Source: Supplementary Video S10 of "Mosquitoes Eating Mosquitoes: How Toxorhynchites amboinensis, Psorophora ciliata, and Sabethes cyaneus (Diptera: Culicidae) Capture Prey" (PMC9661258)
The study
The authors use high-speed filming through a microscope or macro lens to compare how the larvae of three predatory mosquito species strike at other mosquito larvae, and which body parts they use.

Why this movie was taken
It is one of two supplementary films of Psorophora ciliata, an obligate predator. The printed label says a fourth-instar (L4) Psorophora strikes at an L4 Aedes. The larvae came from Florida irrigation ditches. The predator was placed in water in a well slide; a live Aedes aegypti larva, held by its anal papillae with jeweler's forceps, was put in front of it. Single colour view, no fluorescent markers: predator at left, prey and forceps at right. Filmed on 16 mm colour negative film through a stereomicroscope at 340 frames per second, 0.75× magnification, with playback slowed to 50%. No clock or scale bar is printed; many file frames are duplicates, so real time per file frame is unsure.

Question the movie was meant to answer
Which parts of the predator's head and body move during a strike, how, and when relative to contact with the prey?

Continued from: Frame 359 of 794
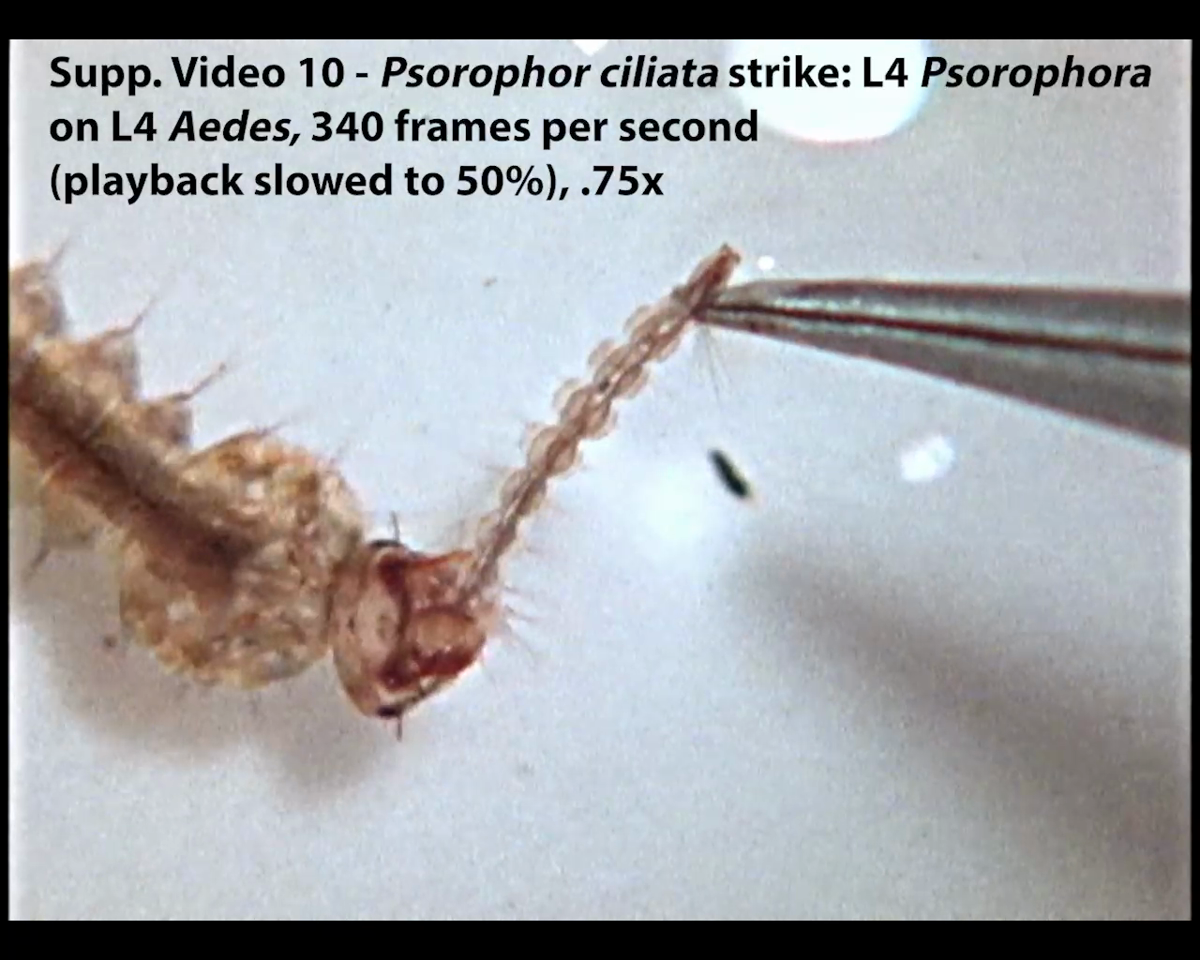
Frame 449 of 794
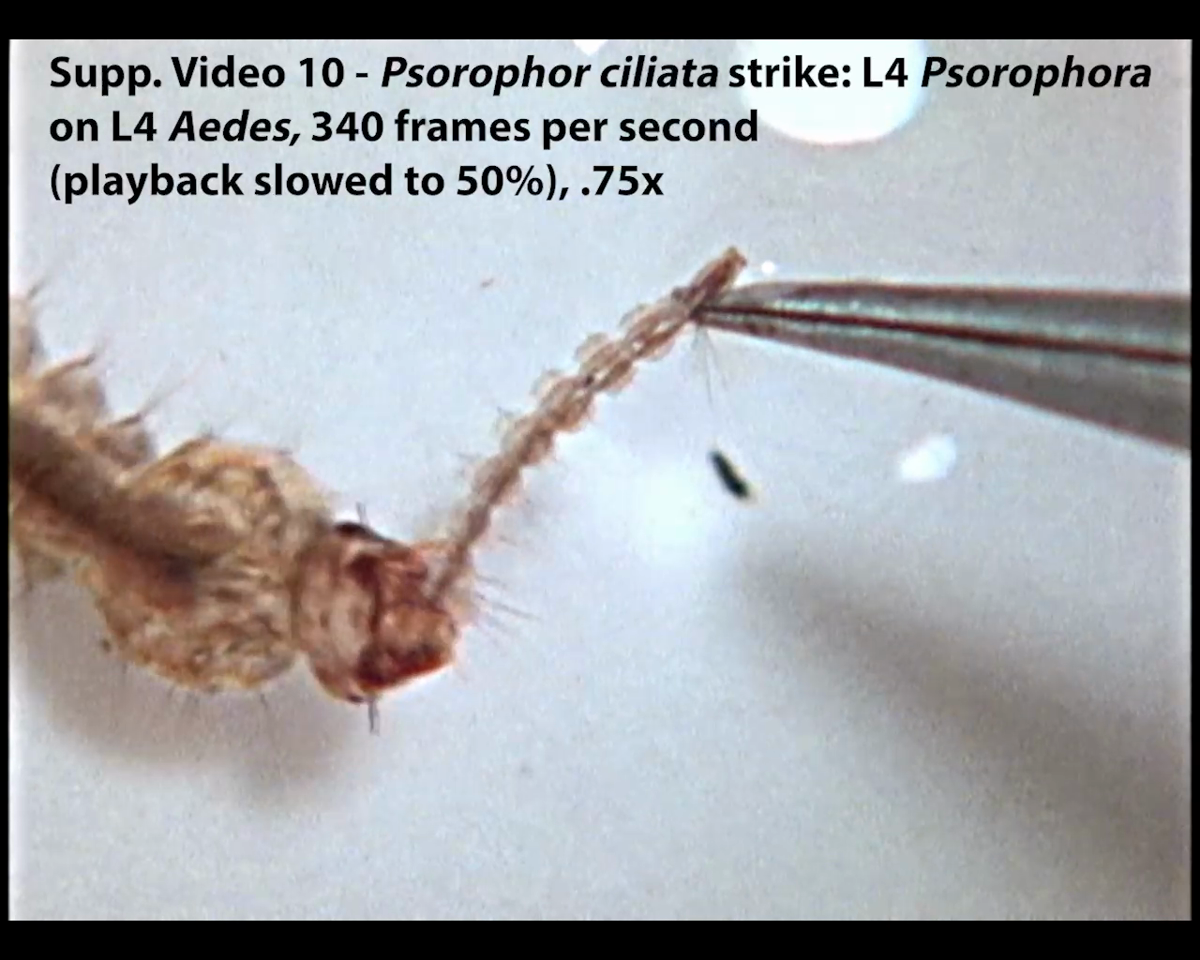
The *Psorophora* keeps its catch under slow traction, with no second lunge. Its head retreats by about a fifth of its width and the thorax by somewhat more, while no neck gap opens, so the trunk, rather than neck retraction, probably still supplies the pull.

The head's roll continues in the same direction but is nearly spent by the end. The eye nearer the prey's abdomen becomes larger and more exposed while the opposite one shrinks toward the edge. Over the same interval the thorax loses its smooth, rounded front and becomes broader and more angular, while pale streaks, probably muscles, show between the gut and the neck. This fits internal pressure falling well after the head was reseated, although some rolling or tilting of the thorax could also alter its outline. The head's twist comes from its own neck muscles or from torque by the tethered prey.

The *Aedes* abdomen spans a slightly longer gap and now bows gently, with its scalloped segment margins less evenly displayed. It has probably been turned along with the predator's head, although its own flexion could contribute. Its front end does not slip free, so the grip holds, but neither a biting stroke nor any swallowing can be made out.

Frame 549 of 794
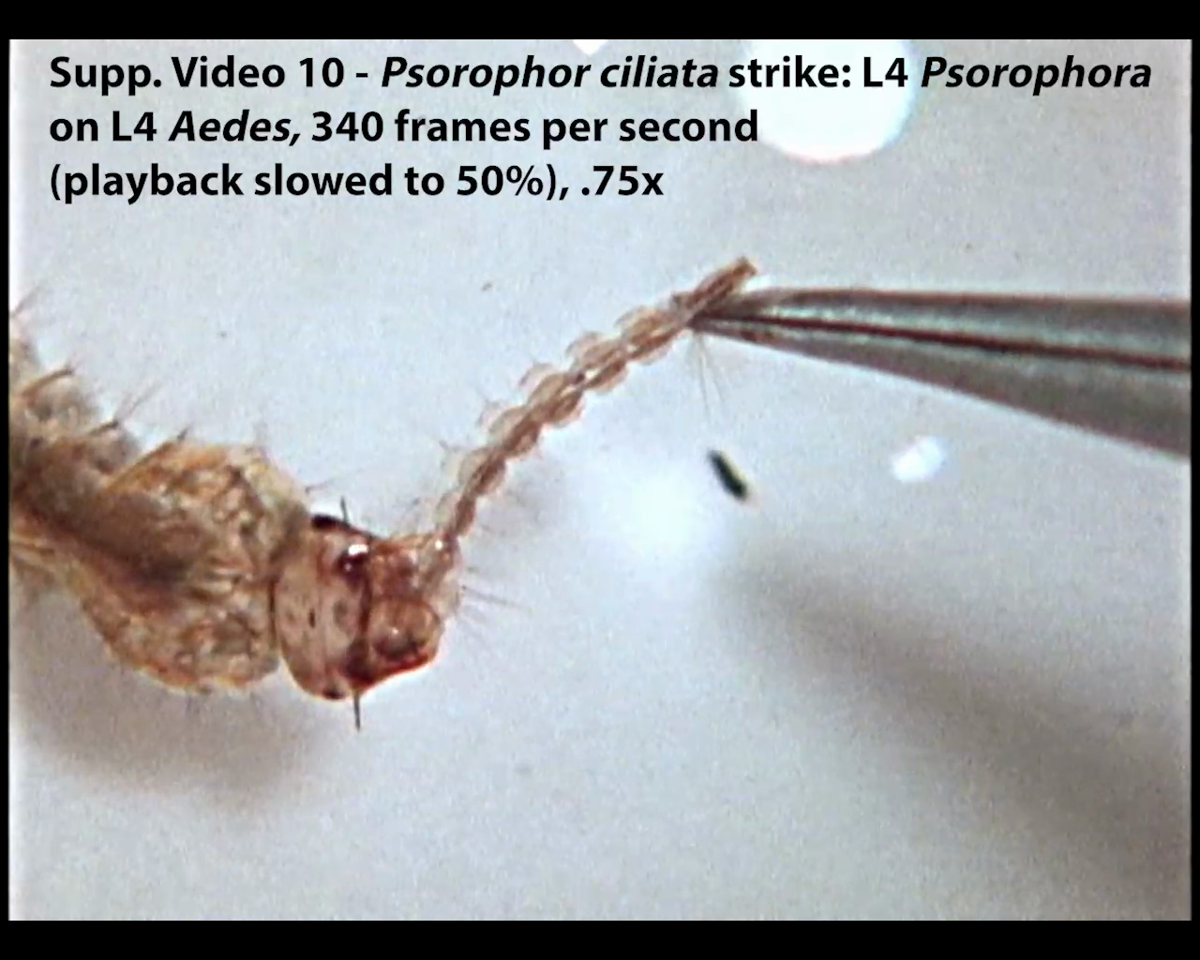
The *Psorophora* keeps holding its catch and slowly changes the angle of its head, with no new strike. The head and thorax slip back only slightly together, so the retreat is nearly spent. The earlier roll has stopped. In its place the head tips slightly forward, reversing a little of the backward tilt made during retraction: the spots on the head capsule shift toward the mouth relative to the eyes, and both antennae stay in view without clear lengthening. Neck muscles probably make this adjustment, perhaps to reposition the prey for feeding, although torque from the tethered prey could contribute. The thorax becomes more plainly lobed, which fits continued relaxation but also a change in its tilt.

The *Aedes* abdomen bows more and turns steeply where it meets the mouthparts, with scalloped margins showing more evenly on both sides. A bent body argues against strong tension now, so holding rather than hauling seems dominant. The bend could be the prey's own flexion or forced by the predator's turning head. The rounded body between the mouthparts becomes clearer; it can be followed back to the prey's captured head. It does not visibly sink inward, and chewing remains unresolved.

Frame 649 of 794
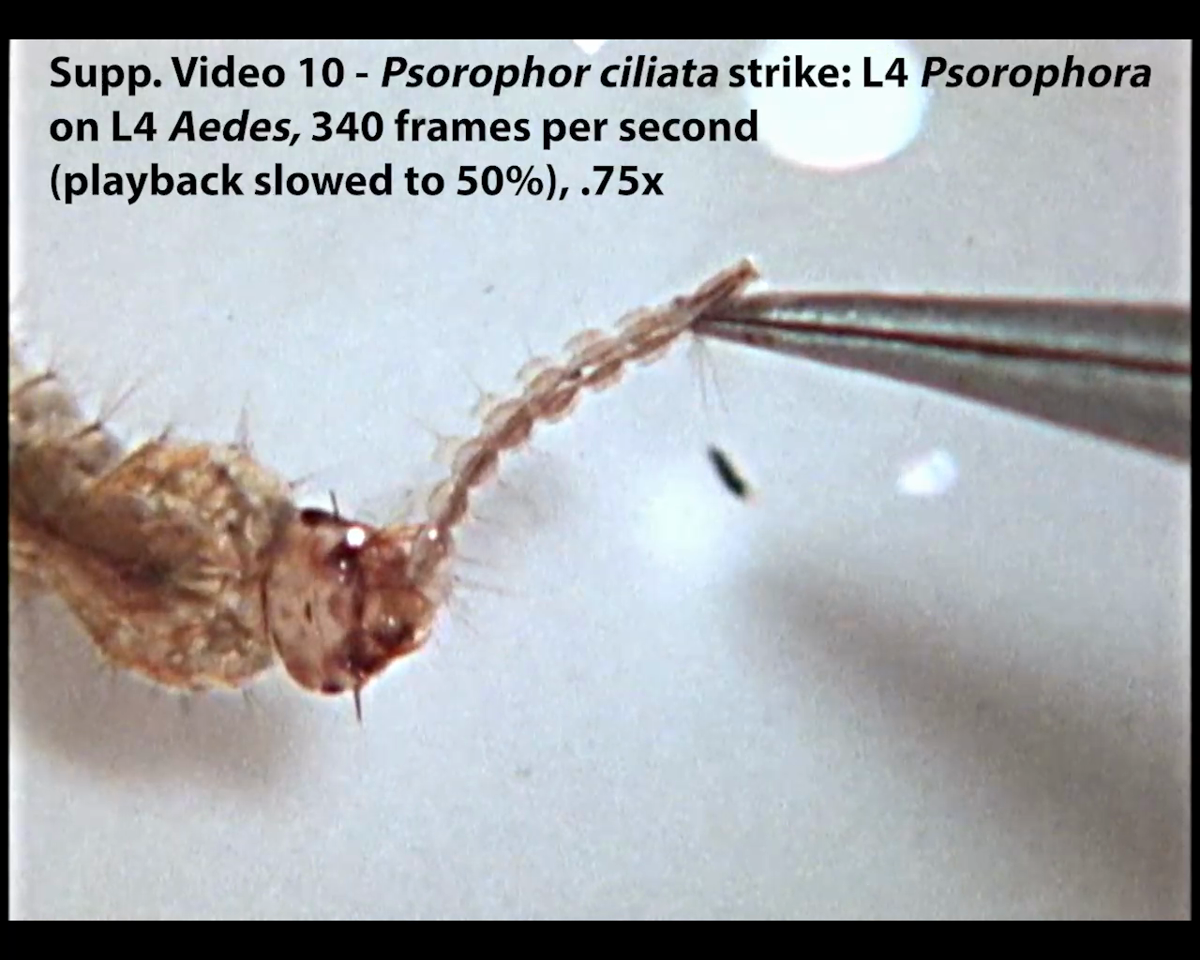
The *Psorophora* has settled into a steady hold, with only a slow residual adjustment of its head and no further strike. The head and thorax slip back together by a very small amount and the neck stays short, so the trunk pull has almost stopped. The head turns slightly toward the prey's trailing abdomen: the eye and antenna on that side shift back toward the thorax, while the opposite antenna barely moves along the body axis. Neck muscles probably make this turn, although the tethered *Aedes* could also bend the head toward the forceps.

The prey's abdomen keeps its bow and steep bend at the mouthparts, moving with the head rather than slipping free or thrashing. This shows that the grip can be maintained without renewed hauling, but not whether the prey is immobilized. The rounded body between the mouthparts does not visibly sink inward, and no repeated jaw stroke is resolved, so feeding cannot be claimed.

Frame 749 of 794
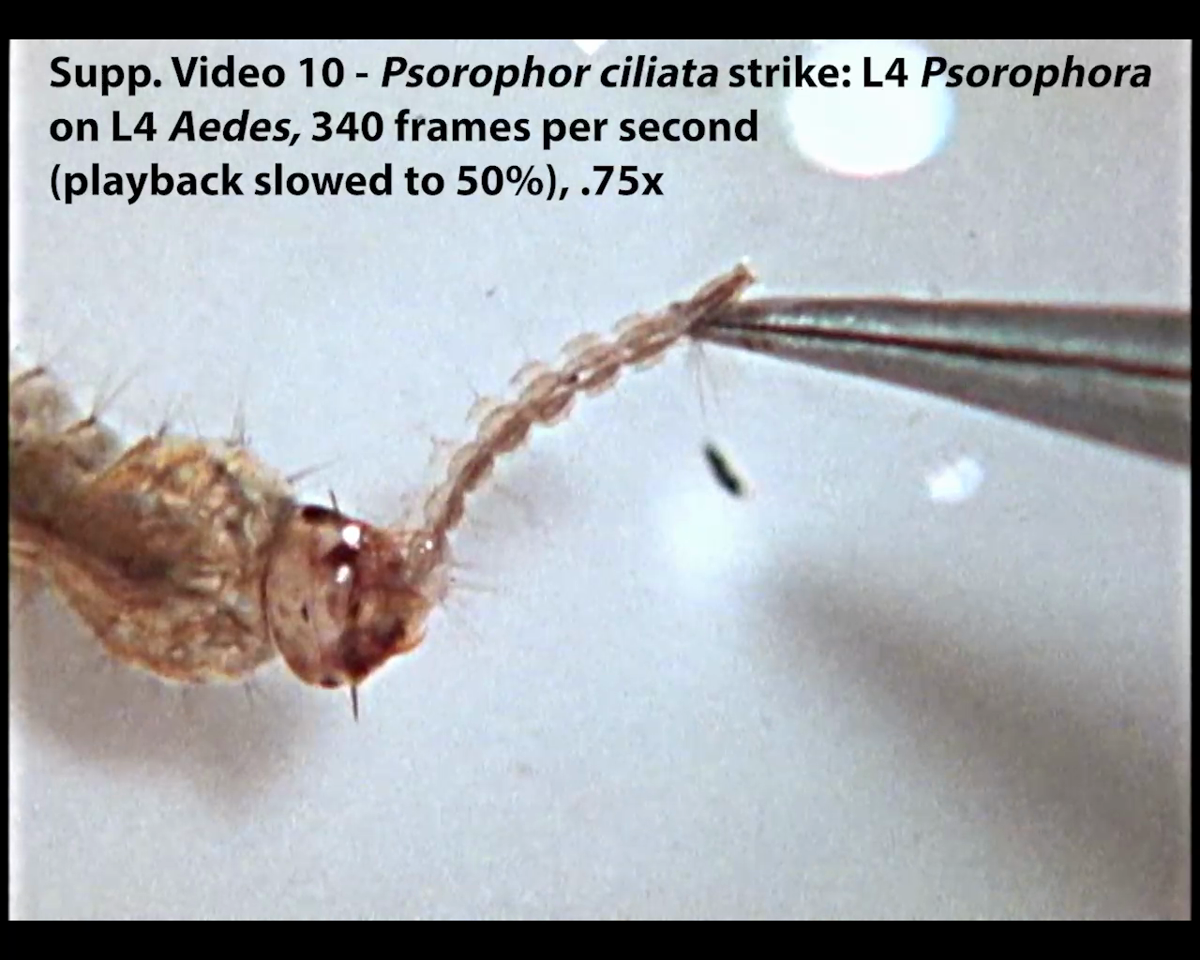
The *Psorophora* keeps its grip and now mainly reworks the angle of its head and mouthparts around the prey, with the trunk pull finished. The thorax barely moves and the neck stays short, while the dark, hardened mouthparts gradually come across the front of the head. The rounded body between them, possibly the prey's front end, becomes shorter and harder to see. This could be slow mouthpart closure or inward drawing of the prey. However, a new highlight on the head capsule shows that its surface has also tilted, so a neck-driven tilt alone could hide that body.

The eyes and antennae otherwise stay nearly in place, making this a local adjustment rather than another strike. The *Aedes* abdomen keeps its bow and steep entry into the mouthparts, without slipping or thrashing. The hold is thus secure, but with no repeated jaw stroke and no visible shortening of the abdomen, neither chewing nor swallowing is shown.

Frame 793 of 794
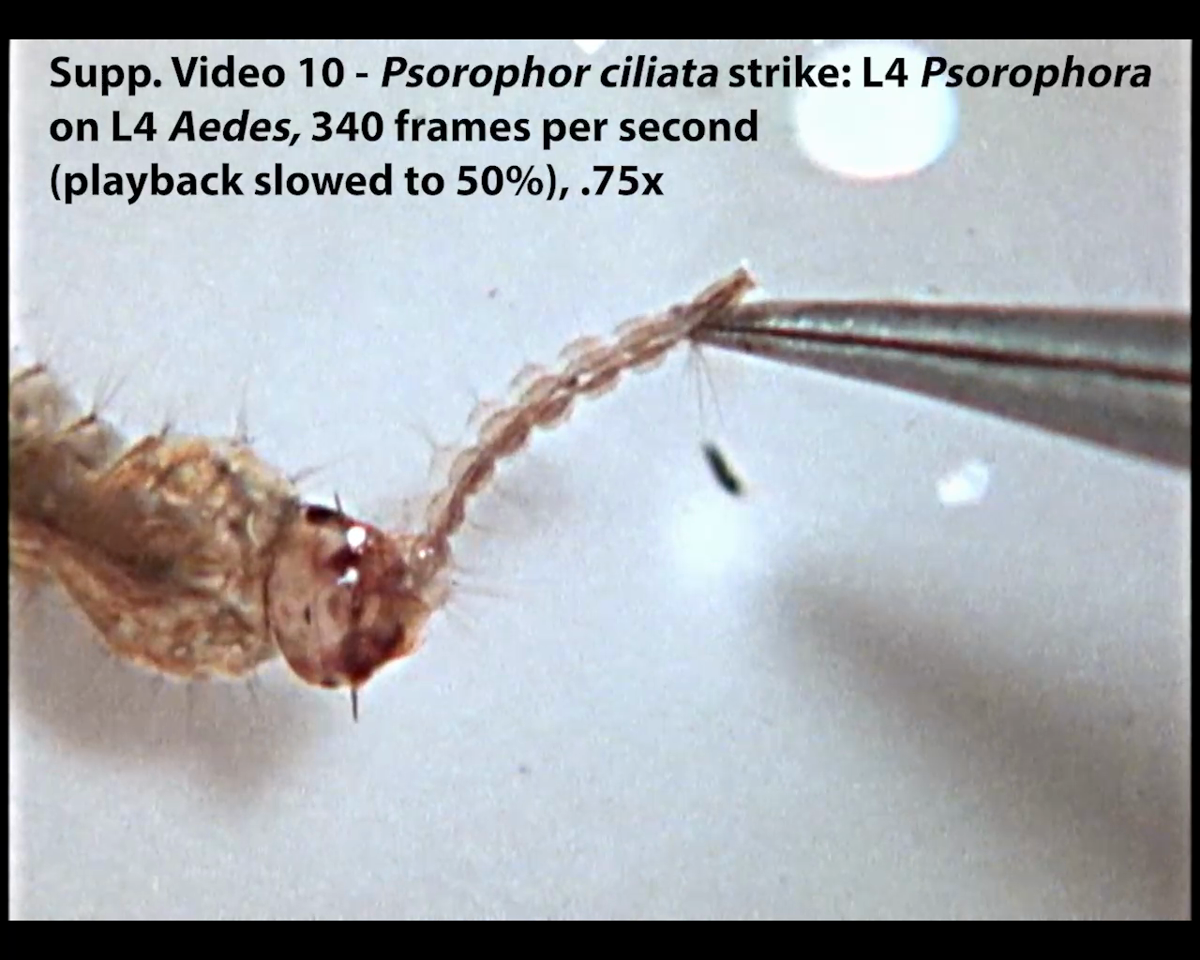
The *Psorophora* ends the movie in a nearly static hold, still gripping the *Aedes* front end with its head seated against the thorax. The only change is a very small continuation of the head's tilt: the dark, hardened mouthparts sit slightly more compactly across its front, while the eyes, antennae and thorax barely shift. Low-level activity in the neck and mouthpart muscles probably maintains this posture, though residual tension from the tethered prey could also cause so slight a change.

The *Aedes* abdomen keeps its bow, its steep entry into the mouthparts and its visible length, with no thrashing or slipping. The fast lunge and slower retraction have therefore given way to a stable grip that needs no further neck extension or trunk pull. Because no rhythmic jaw stroke appears and no more prey visibly passes inward, the sequence shows capture and restraint, but not chewing, swallowing or the prey's death.

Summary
The *Psorophora* larva captures prey with a protrusible head on a stretchable neck, grasping brushes and a trunk that can haul. The file holds only about 48 distinct images, each repeated; if each is one exposure at 340 per second, the whole movie lasts about 0.14 s. At frame 1 its head is seated against a lobed thorax. By frame 65 the stiff bars at its front corners, probably bundled palatal brushes, have lifted before the head shot forward, and the thorax has rounded. Stored hemolymph pressure probably drives this, as other work indicates. By frame 111 the head has made the last third of its advance, the brushes stay splayed and the *Aedes* has swung away. By frame 185 the prey's front end is drawn into the mouth region, while first one brush and then the other loosens and folds over it. The neck shortens, first as the thorax moves up, then as the head pulls back, tipping and rolling (to 245). By 279 the head is reseated and the thorax, still round, backs off and swings sideways. From 279 to 449 the head rolls partly back while the trunk hauls, and the thorax becomes lobed again between about 359 and 549. From 649 to 793 the predator holds its catch almost still.

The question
The movie answers partly. It clearly shows the head's launch on an elongating neck, and the order of visible parts. The brush-like bars lift one distinct image before launch and swing out during it (frames 1–65). They remain open after first contact (65–111). The brush by the prey's head starts to change in the same step in which the prey starts toward the mouth; the other fans two steps later (111–185), and folding continues to 245. Neck retraction follows capture (185–279), then the trunk pulls. If each image is one exposure, the head reaches the prey about 6 ms after launch and full extension at about 12 ms. Mandibles and maxillae are not separately resolved, so their timing is unanswered. Most of the abdomen is out of view, so its contraction is untested. These times depend on no film frame having been dropped. At that rate the final hold is also short, so absence of a jaw stroke says little about later feeding.

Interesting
The thorax rounds up during the lunge but stays round after the head is reseated, becoming lobed only later. It may act as a pressurized chamber whose pressure outlasts neck extension. I am moderately sure of the shape change and its lag but unsure of the cause, since tilt contributes. Simultaneous side and top filming, with pressure recording or a small puncture to vent hemolymph, would test this.

The two brushes do not fold together: the one beside the prey's head changes first, just as the prey begins to move back. That brush, hidden jaws or inflowing water could start the capture. I am fairly sure of the order between the brushes, but not of the mechanism. Tracer particles in the water, ventral filming and brush removal would separate these.

The head tips back and rolls while it is being retracted, then rolls partly back while the prey is held, with less turning of the thorax. The predator may be reorienting prey for feeding, or the tethered *Aedes* may be twisting it. I have low confidence in active control. Comparing free with tethered prey, and recording from neck muscles, would decide.

